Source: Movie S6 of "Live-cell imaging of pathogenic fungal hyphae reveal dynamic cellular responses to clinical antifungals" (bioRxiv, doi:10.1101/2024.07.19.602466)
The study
The authors grow hyphae of Aspergillus fumigatus and Candida albicans in microfluidic chambers at 37 °C, perfuse them with Caspofungin or AmBisome, and film how the living hyphae respond over hours.

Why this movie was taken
To view C. albicans hyphae under AmBisome (liposomal Amphotericin B, which targets membrane ergosterol) with carefully tuned differential interference contrast (DIC) optics. It is a single greyscale DIC panel; no fluorescent marker is shown. The dose is unsure: the caption says MIC (0.5 µg/ml for this species), the main text says 4 µg/ml. The printed clock is hh:mm, from 00:00 to 14:00, with the label 'Drug Added' in the first and last frames; 57 frames, about 15 min apart. White arrows are the authors' pointers to regions along the hyphae. Time series in this study were registered to remove drift, so the image border may shift or tilt. Scale bar 10 µm.

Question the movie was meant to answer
Does the appearance of the hyphae and their surface change during AmBisome perfusion, and if so, where and when?

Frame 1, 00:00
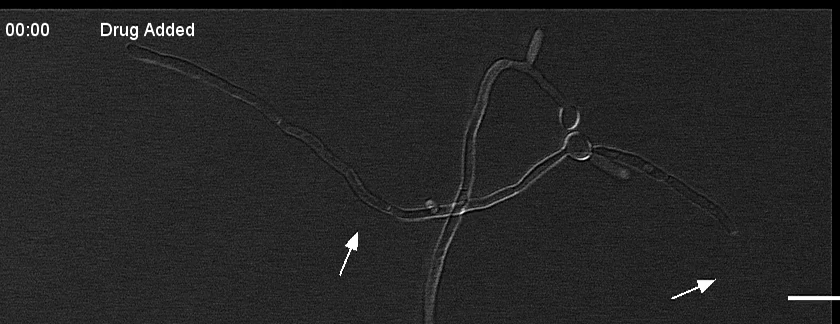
Two round Candida albicans mother yeast cells have germinated into hyphae, one sending out filaments on two sides and the other a single filament that bends sharply and crosses its neighbour's. A short side projection at the bend, another beside the lower mother cell and a small knob near the crossing are probably young branches or lateral buds.

In C. albicans generally, a hypha extends at its tip, where the Spitzenkörper and polarisome direct secretory vesicles carrying membrane and wall enzymes. Septa divide the tube behind, and older compartments become largely vacuolar. Turgor presses the ergosterol-rich plasma membrane against a wall of glucan, chitin and mannoprotein.

AmBisome challenges that membrane: its liposomes deliver amphotericin B, which binds and extracts ergosterol and can form ion-leaking pores. Lost ion gradients could stop growth, collapse turgor and disorganise the cytoplasm, while damaged membrane or wall might alter the surface.

At drug addition the hyphae look intact. DIC, which reports refractive-index gradients, shows continuous, smooth, nearly parallel edges, mostly even contents and a few rounded internal structures, probably vacuoles. No collapse, rupture or material shed around the cells is evident, and the surrounding medium is clear. One frame cannot establish viability or growth, so this is the structural baseline.

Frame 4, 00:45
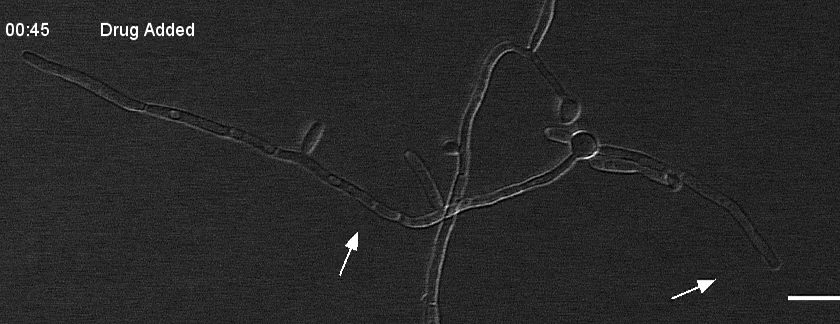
The hyphae are still alive and growing 45 minutes into perfusion, so AmBisome has not yet stopped polarised growth. Both visible main tips advance, the long filament by about twice as much as the shorter one on the other side of its mother cell. The earlier projections prove to be true branches: the one at the bend grows out of view, the one beside the lower mother cell extends along its neighbour, and the knob near the crossing becomes a slender filament.

New growth sites also appear under drug. A bump visible by 00:15 on the long hypha becomes a stout branch, while by 00:30 a bud on the bent hypha and a projection from the lower mother cell begin to emerge. This implies working vesicle delivery and enough turgor to expand new wall; perhaps too little amphotericin B has reached the membrane.

Behind the growing tips, rounded contents are more distinct, probably vacuoles, though focus contributes. The hyphal edges stay smooth, with no convincing shedding or collapse.

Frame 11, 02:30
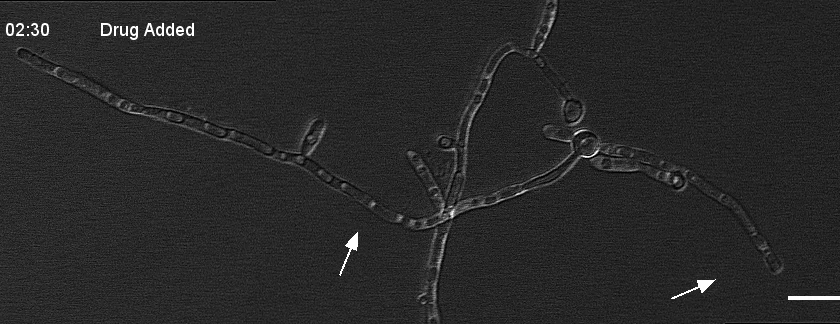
Polarised growth stops abruptly between 00:45 and 01:00, and the hyphal contents reorganise at the same time. From then to 02:30 both visible main tips and the young branches gain almost no length, while the interiors, branches included, break into rounded bodies separated by denser segments. Both mother cells also show an inner ring from 01:00, either a large vacuole or a protoplast drawn back from its wall. A focus shift may sharpen these features but would not halt growth.

Amphotericin B has probably now disrupted enough ergosterol-rich membrane for ion loss to undermine turgor and vesicle delivery, with vacuoles swelling or fragmenting; DIC cannot separate these.

A faint cloud lies beside the long hypha from 01:00 and thins until, by 02:15-02:30, short strands stand on the hyphal edge there, with a tiny spur near the tip. Granules gather beside the slender branch near the crossing from 01:00. These could be leaked contents, membrane extruded through the wall, or drug and debris aggregates. The walls still hold the tubes' overall shape, so arrest has come without gross collapse; death is not established.

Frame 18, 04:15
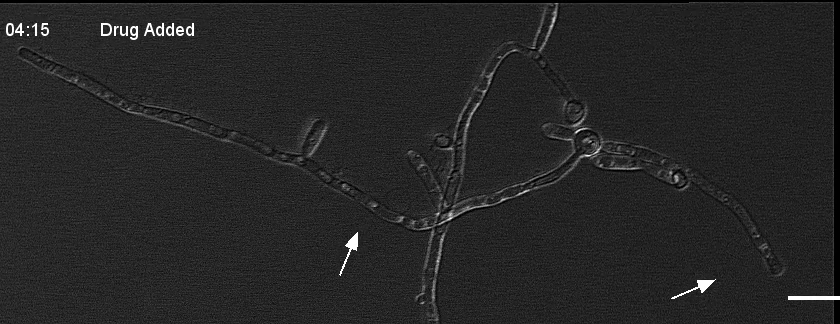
The arrested hyphae begin to carry attached material at the arrowed segment while their interiors turn from compartmented to finely granular. Between 02:30 and 02:45 a tuft of short strands appears on the long hypha between the stout branch and the crossing, and it stays there to 04:15. Holding one place on the wall favours membrane or contents pushed out locally, or drug lipid caught there, over drifting debris. Faint granular material also lies farther out along the same edge, and from about 03:15 a pale rounded outline shows beside the hypha near the crossing, perhaps a bleb or lipid-drug aggregate.

Inside, the long hypha's tip region loses its large oval bodies in the same 02:30-02:45 step. The shorter hypha's outer part, smooth to about 03:00, is mottled by 03:30, and the long hypha between its bend and the stout branch fades more slowly, by 03:45-04:15. Segments near the crossing still hold discrete bodies, so deterioration is uneven between compartments. Vacuoles are probably rupturing and cytoplasm coagulating as membranes lose their ion barriers; focus may add to the fading. The walls hold and neither visible main tip lengthens.

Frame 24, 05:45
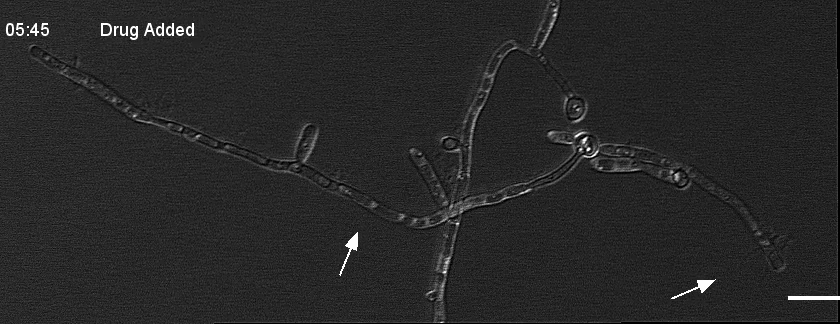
The arrested hyphae now change shape as well as surface. Between 04:30 and 04:45 the long hypha's tip draws back about 2 µm without regaining its length, and the tube between its bend and the stout branch narrows from about 2.1 to 1.7 µm and stays narrow, as an elastic wall would on losing turgor. A focus or tilt change could exaggerate the narrowing.

Between 05:00 and 05:15 short, irregular strands appear abruptly on the shorter hypha just behind its tip and persist to 05:45, while the tip compartment loses its dense bodies and leaves a faint outline. This probably reflects a local breach expelling cytoplasm or membrane, although lipid-drug aggregates catching on damaged wall could look similar. The tuft at the long hypha's arrowed segment and the fuzz farther out remain, with a spike near that tip from 05:30. The pale outline by the crossing fades, so it was transient.

The junction mother cell gains bright internal granules from 04:30, its short projection brightens by 05:00, and the upper mother cell gains smaller ones, perhaps condensed cytoplasm or lipid. By 05:45 the bent hypha below the crossing has shifted sideways and shows brighter, broken contents, but that rests on one frame and may involve focus.

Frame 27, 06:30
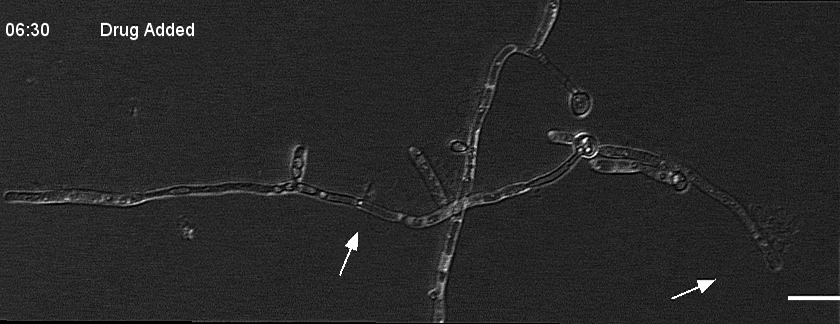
Strands enlarge at both arrowed sites just before the long hypha swings sideways like a limp tube. Between 05:45 and 06:00 the tangle behind the shorter hypha's tip spreads, while a new dark spike with a fan of fine threads rises abruptly from the long hypha's arrowed segment and a thin arc shows beneath it. The spike persists to 06:30, rooted where a bright spot lies inside the tube. Extruded membrane or trapped drug lipid would fit; simultaneous change at two sites could also reflect a flow pulse spreading strands already there.

Between 06:00 and 06:15 the outer part of the long hypha bends beyond the stout branch. By 06:30 the bend has moved back to the arrowed segment, carrying the branch with it, while the distance from branch to tip barely changes. Perfusion flow is probably pushing a hypha that has lost turgor or its grip on the surface. Nothing breaks, so the walls and connections between compartments hold.

A clump beside the long hypha at 06:00 lies on its other side by 06:15, then moves the same way as the hypha; it could be shed fuzz or passing debris. The swinging segment looks smoother, so some coating was perhaps lost, although DIC edge contrast changes with orientation. The bent hypha's sideways shift persists, so it was real.

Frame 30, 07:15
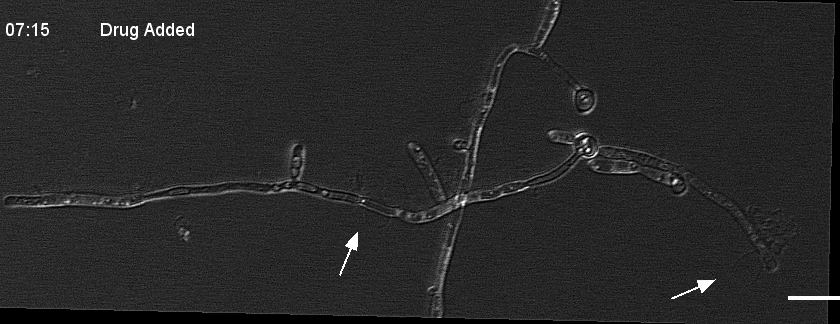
The hyphae remain arrested and damage now progresses mainly in place: neither visible main tip lengthens, and the long hypha's sideways swing has largely stopped, as if the slack tube has settled into a new position.

Material stays rooted at both arrowed sites. The tangle beside the shorter hypha's tip keeps its place and roughly its size through 07:15, so it is anchored to the wall rather than drifting past, and very thin strands show faintly on the opposite side of the tip at 06:45 and again at 07:15. The spike at the long hypha's arrowed segment stands upright at 06:45 and fades to faint threads by 07:15, having moved with the hypha when it swung, which shows attachment. Leaked, coagulated contents or trapped lipid-drug material still fit equally well. The shorter hypha's tip compartment remains a faint outline, but its wall holds.

The small bud on the bent hypha keeps a clear oval outline until 07:00, then looks smaller and denser at 07:15. It may have lost turgor and shrunk, though rotation or focus could explain a single-frame change.

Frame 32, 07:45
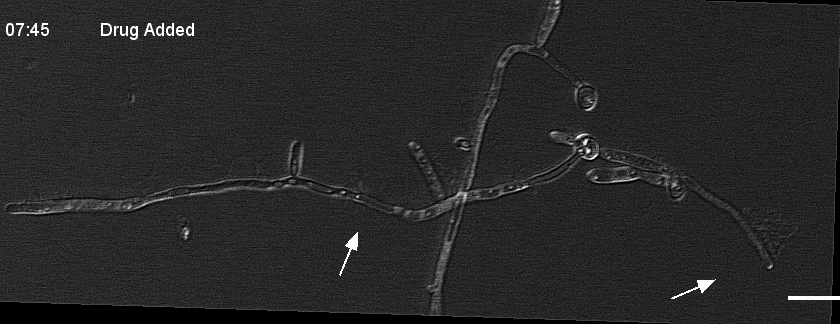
The hyphae show no recovery of polarised growth: neither visible main tip advances, and the young branches move like slack tubes instead of extending. Between 07:30 and 07:45 the rounded end of the branch beside the junction mother cell swings away from that cell, pivoting near where the branch overlaps the shorter hypha. That end is therefore free, or has come loose. Flow probably pushes it, and the wall keeps its outline. The outermost long hypha also sags slightly, so its sideways movement has not completely ended.

The shorter hypha's outer part, mottled and faint at 07:15, appears by 07:45 as a continuous tube with smoother edges and a narrower tip. Its wall probably survives behind the anchored tangle; settling into focus explains this better than repair, and I would no longer call the tip compartment nearly empty with confidence.

The bent hypha's bud is oval again, so its apparent shrinkage at 07:15 was probably rotation or focus.

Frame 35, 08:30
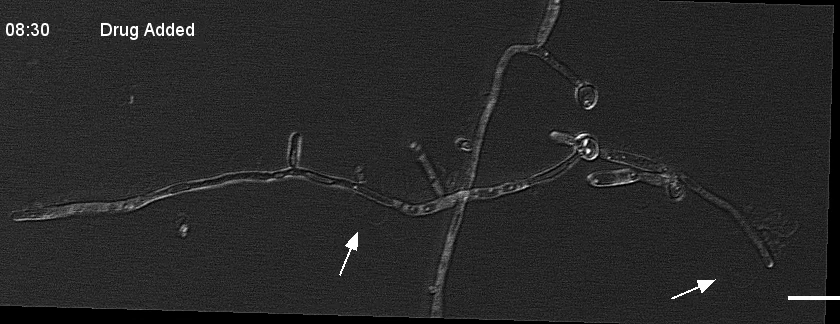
The hyphae remain arrested, and the main change is in the material attached to their surface. At the arrowed segment of the long hypha, the strands that stood there as faint threads at 07:45 gather into a compact upright clump by 08:30, and a very thin loop hangs on the opposite side, where thin arcs were already traceable from 06:00. The tangle near the shorter hypha's tip stays anchored but opens into more distinct, curling threads. Such flexible filaments are probably membrane or lipid extruded through the wall or drawn out by flow, perhaps mixed with AmBisome lipid; they look less like granular coagulated cytoplasm, but DIC cannot identify them.

The long hypha still behaves as a slack tube: its middle shifts, carrying the stout branch, while its outermost part sags the other way without lengthening.

Inside, the upper mother cell looks clearer within its ring, and the bent hypha loses much of its mottling. Continued cytoplasmic breakdown or loss could explain this, though a focus change could too. The walls still hold.

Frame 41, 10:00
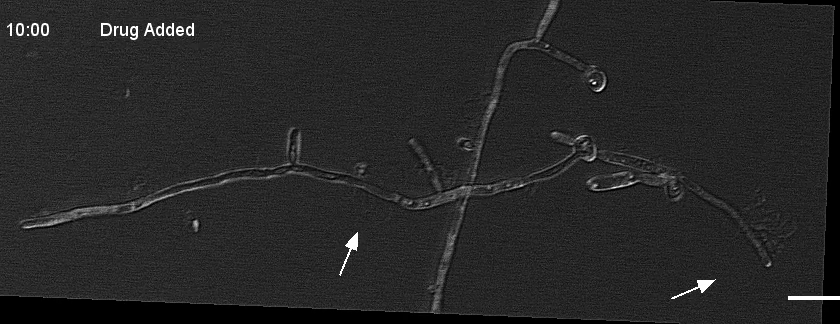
The arrested hyphae now change at the mother cells, abruptly and together. Between 09:15 and 09:30 the junction mother cell loses its large bright internal bodies and its ring becomes less regular, and it stays that way to 10:00. Persistence favours rupture or release of condensed contents, or partial collapse of the cell, over focus alone. In the same interval the upper mother cell swings away on its narrow hypha, so it is poorly anchored. Faint material lies between the two cells only at 09:15; it could be expelled contents or a passing aggregate that knocked them.

Surface material also spreads. From 09:15 the tangle on the shorter hypha gains strands farther back from the tip, and by 10:00 fine fuzz lines the bent hypha and the long hypha near the crossing. Several shedding or trapping sites along the wall now seem likelier than one breach.

The long hypha's tip draws back and sags between 08:45 and 09:00, then holds, consistent with slack walls. No tip grows.

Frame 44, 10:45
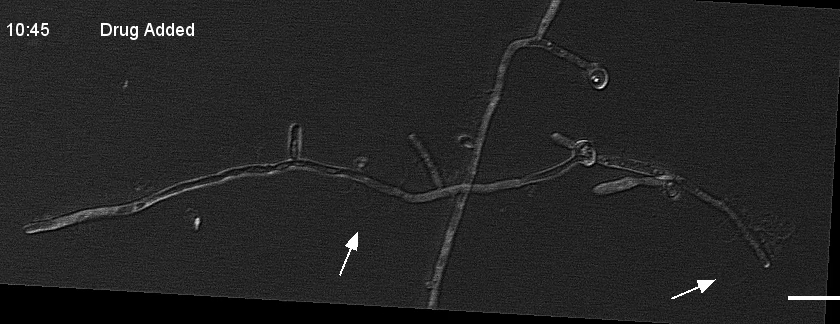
The hyphae remain arrested, and two regions abruptly lose their last visible internal structure between 10:30 and 10:45. The long hypha on both sides of the crossing and the free-ended branch hold distinct rounded bodies through 10:30; by 10:45 both are smooth, evenly bright tubes, and the branch has lost its sharp double edge. Vacuoles have probably burst and mixed with the remaining cytoplasm inside walls that still stand. Focus also changes, since the bent hypha sharpens at 10:30 and softens again at 10:45. However, the bodies were visible in the equally soft view at 10:15, so defocus alone explains their loss poorly. The bent hypha itself does vary with focus, so its loss of mottling at 08:30 is weak evidence of cytoplasmic loss.

Other compartments keep their structure: the shorter hypha beside the junction mother cell is still mottled, and the long hypha's outer part keeps a clear oval body, probably a vacuole, beside an apparent septum.

The long hypha's outermost part sags slightly again, as a slack tube would, though residual registration could contribute. The tangle stays anchored to the shorter hypha, and a thin loop hangs clearly below the long hypha's arrowed segment at 10:30. Extruded membrane or trapped drug lipid both remain possible.

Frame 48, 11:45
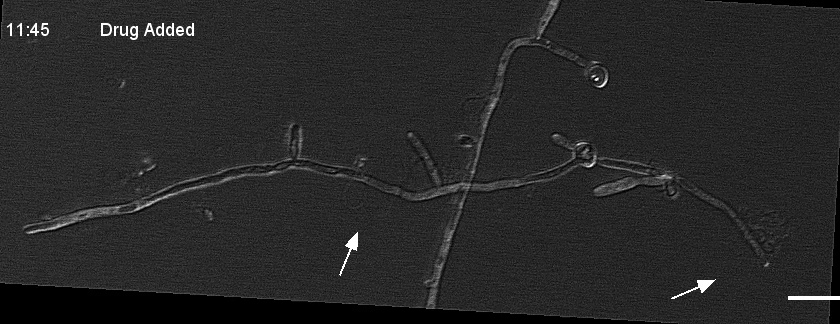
The hyphae stay arrested, with neither visible main tip lengthening, and internal breakdown now reaches the shorter hypha next to the junction mother cell. Its segment, mottled at 10:45, is clear along its middle by 11:00 and along nearly its whole length by 11:15, leaving a tube with two sharp edges that persists to 11:45. Cytoplasm or vacuole remnants may have broken down or leaked away inside a surviving wall, although a small tilt of the slack tube could also smooth its appearance. The free-ended branch and the long hypha around the crossing stay smooth throughout the hour, so their loss of rounded bodies was not a passing focus change.

The tangle near the shorter hypha's tip remains anchored for the whole hour. By 11:45 it shows coarser loops close to the wall while the last stretch before the bright tip grows fainter; further extrusion or a collapsing tip would fit, but one frame cannot separate these from focus.

Beside the outer long hypha, faint material becomes a distinct clump at 11:45 just as the loose particle on the other side shifts. That joint change suggests passing or resettling debris rather than fresh release from the hypha.

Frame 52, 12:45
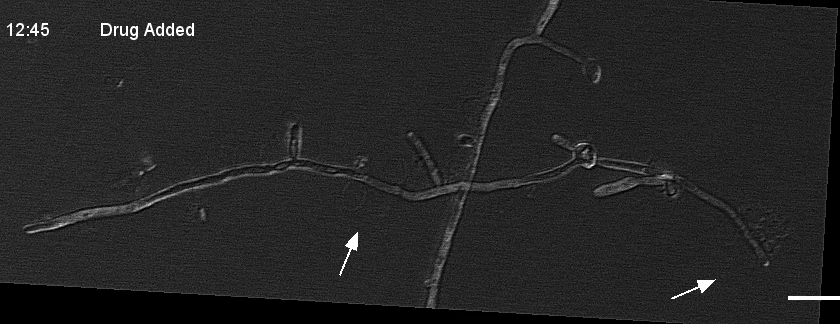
The upper mother cell abruptly loses refractive contrast between 11:45 and 12:00. Its bright rings and dense internal body give way to a small, faint oval that persists to 12:45, and the narrow hypha joining it also looks smoother. The cell has probably leaked its remaining contents and partly deflated, as expected if its membrane finally failed. However, it is poorly anchored and moves slightly in the same step, so tilting into a different focal plane could also remove the rings. The junction mother cell keeps its irregular ring, which argues against a focus change across the whole field.

Elsewhere the hyphae remain arrested within standing walls. The tangle stays anchored near the shorter hypha's tip while its strands rearrange, as flexible material would in flow. The coarse loops at 11:45 soften, and the stretch before the tip remains traceable, so progressive tip collapse is not supported. A very fine loop about 4 µm wide hangs beneath the arrowed part of the long hypha, clear at 12:00 and 12:30 and fainter between, consistent with attached membrane or drug lipid.

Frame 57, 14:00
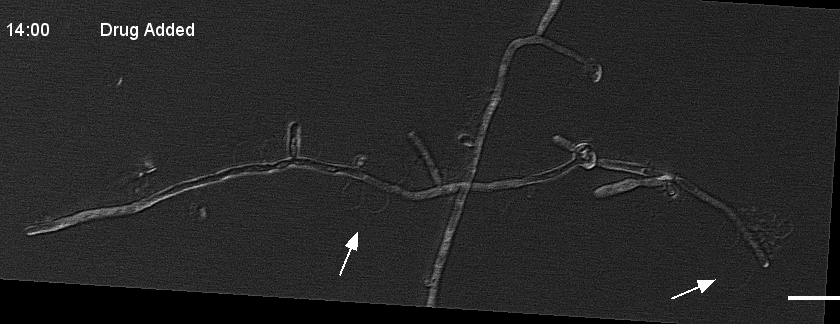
The hyphae end the 14 hours without recovering growth: neither visible main tip advances, and the walls still hold their tubes. What continues to change is the flexible material at their surface. Beneath the arrowed part of the long hypha the fine loop is sharp at 13:30, about the same 4-5 µm width as before, and two such loops lie side by side at 14:00, with fainter ones near the stout branch. The tangle by the shorter hypha's tip keeps broad curls, and a very thin thread lies on the opposite side at 13:30 and 14:00. Membrane tubules or lipid strands, perhaps mixed with AmBisome lipid, fit this better than granular cytoplasm. The loops move and pass in and out of focus, so fresh extrusion is unproven.

At 13:30 focus briefly changes: the shorter hypha thins, the bent hypha sharpens and the upper mother cell shows a fuller, textured outline, all reversing by 13:45. That cell's size therefore depended on focus or tilt, so deflation at 12:00 is weakened, but its bright inner body does not return, which still favours lost contents. Nor do rounded bodies return in the free-ended branch or the long hypha around the crossing. Lasting arrest is clear; death remains probable but untested.

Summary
*Candida albicans* hyphae grow by sending membrane and wall material to their tips while turgor stretches the new wall, so they depend on an ion-tight, ergosterol-rich membrane. AmBisome carries amphotericin B to that membrane, its liposomes crossing the wall intact (PMC5801470). Here, smooth hyphae kept extending and branching until about 00:45, then arrested by 01:00 as their contents broke into rounded bodies, probably swollen or fragmented vacuoles. From 02:45 to 04:15 several compartments turned mottled or granular. Strands stood on the long hypha's arrowed segment from 02:45 and behind the shorter hypha's tip from 05:15. At 04:30-04:45 the long hypha drew back and narrowed, and at 06:00-06:30 it swung sideways without breaking, probably limp and pushed by flow. The junction mother cell lost its bright bodies at 09:15-09:30, and the free-ended branch and the long hypha around the crossing lost theirs at 10:30-10:45. The picture is of membrane and cytoplasm failing inside walls that still hold their shape. Neither visible main tip resumed growth; death is probable but untested.

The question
Yes: the hyphae and their surface change, although the movie cannot show what the new material is. Edges are clean at 00:00. A faint cloud lies beside the long hypha from 01:00, leaving short strands on its edge by 02:15-02:30. At the long hypha's arrowed segment a tuft appears at 02:45, a spike with fanning threads at 06:00 and a compact clump by 08:30; thin loops hang beneath and are clear at 10:30, 12:30 and 14:00. At the other arrow, a tangle starts behind the shorter hypha's tip at 05:00-05:15, spreads by 06:00 and stays anchored. Persistent, flexible strands suggest extruded membrane or trapped drug lipid. Focus affects their visibility and the dose is unsure. In a separate movie of this study, a no-drug colony keeps growing while an AmBisome colony stops, which ties the arrest to the drug; no untreated hyphae are shown with these optics, so the strands lack that control.

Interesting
First, both visible main tips and the young branches stop within one frame interval after 45 minutes of growth. This could mean that amphotericin B must reach a threshold, or simply that delivery is delayed. The arrest is secure, its timing's cause is not. Faster imaging with labelled AmBisome and a membrane-potential dye would separate these.

Second, neighbouring compartments deteriorate hours apart: the long hypha's tip region is granular at 02:45 and the shorter hypha's outer part by 03:30, while segments around the crossing keep distinct bodies until 10:30 and lose them within 15 minutes. Septa may isolate damage, or drug uptake may differ. The late loss is fairly secure because the bodies stay absent when focus sharpens again at 13:30. Vacuole and cytoplasmic reporters with propidium iodide, plus septation mutants, would test it.

Third, the hyphae become slack without breaking, which suggests that turgor is lost before the wall fails. The long hypha narrows from about 2.1 to 1.7 µm over an hour before it swings. The bending is clear, but loosened attachment could also explain it, and focus could exaggerate the narrowing. Controlled flow pulses, osmotic shifts and stiffness measurements, with untreated hyphae alongside, would tell these apart.

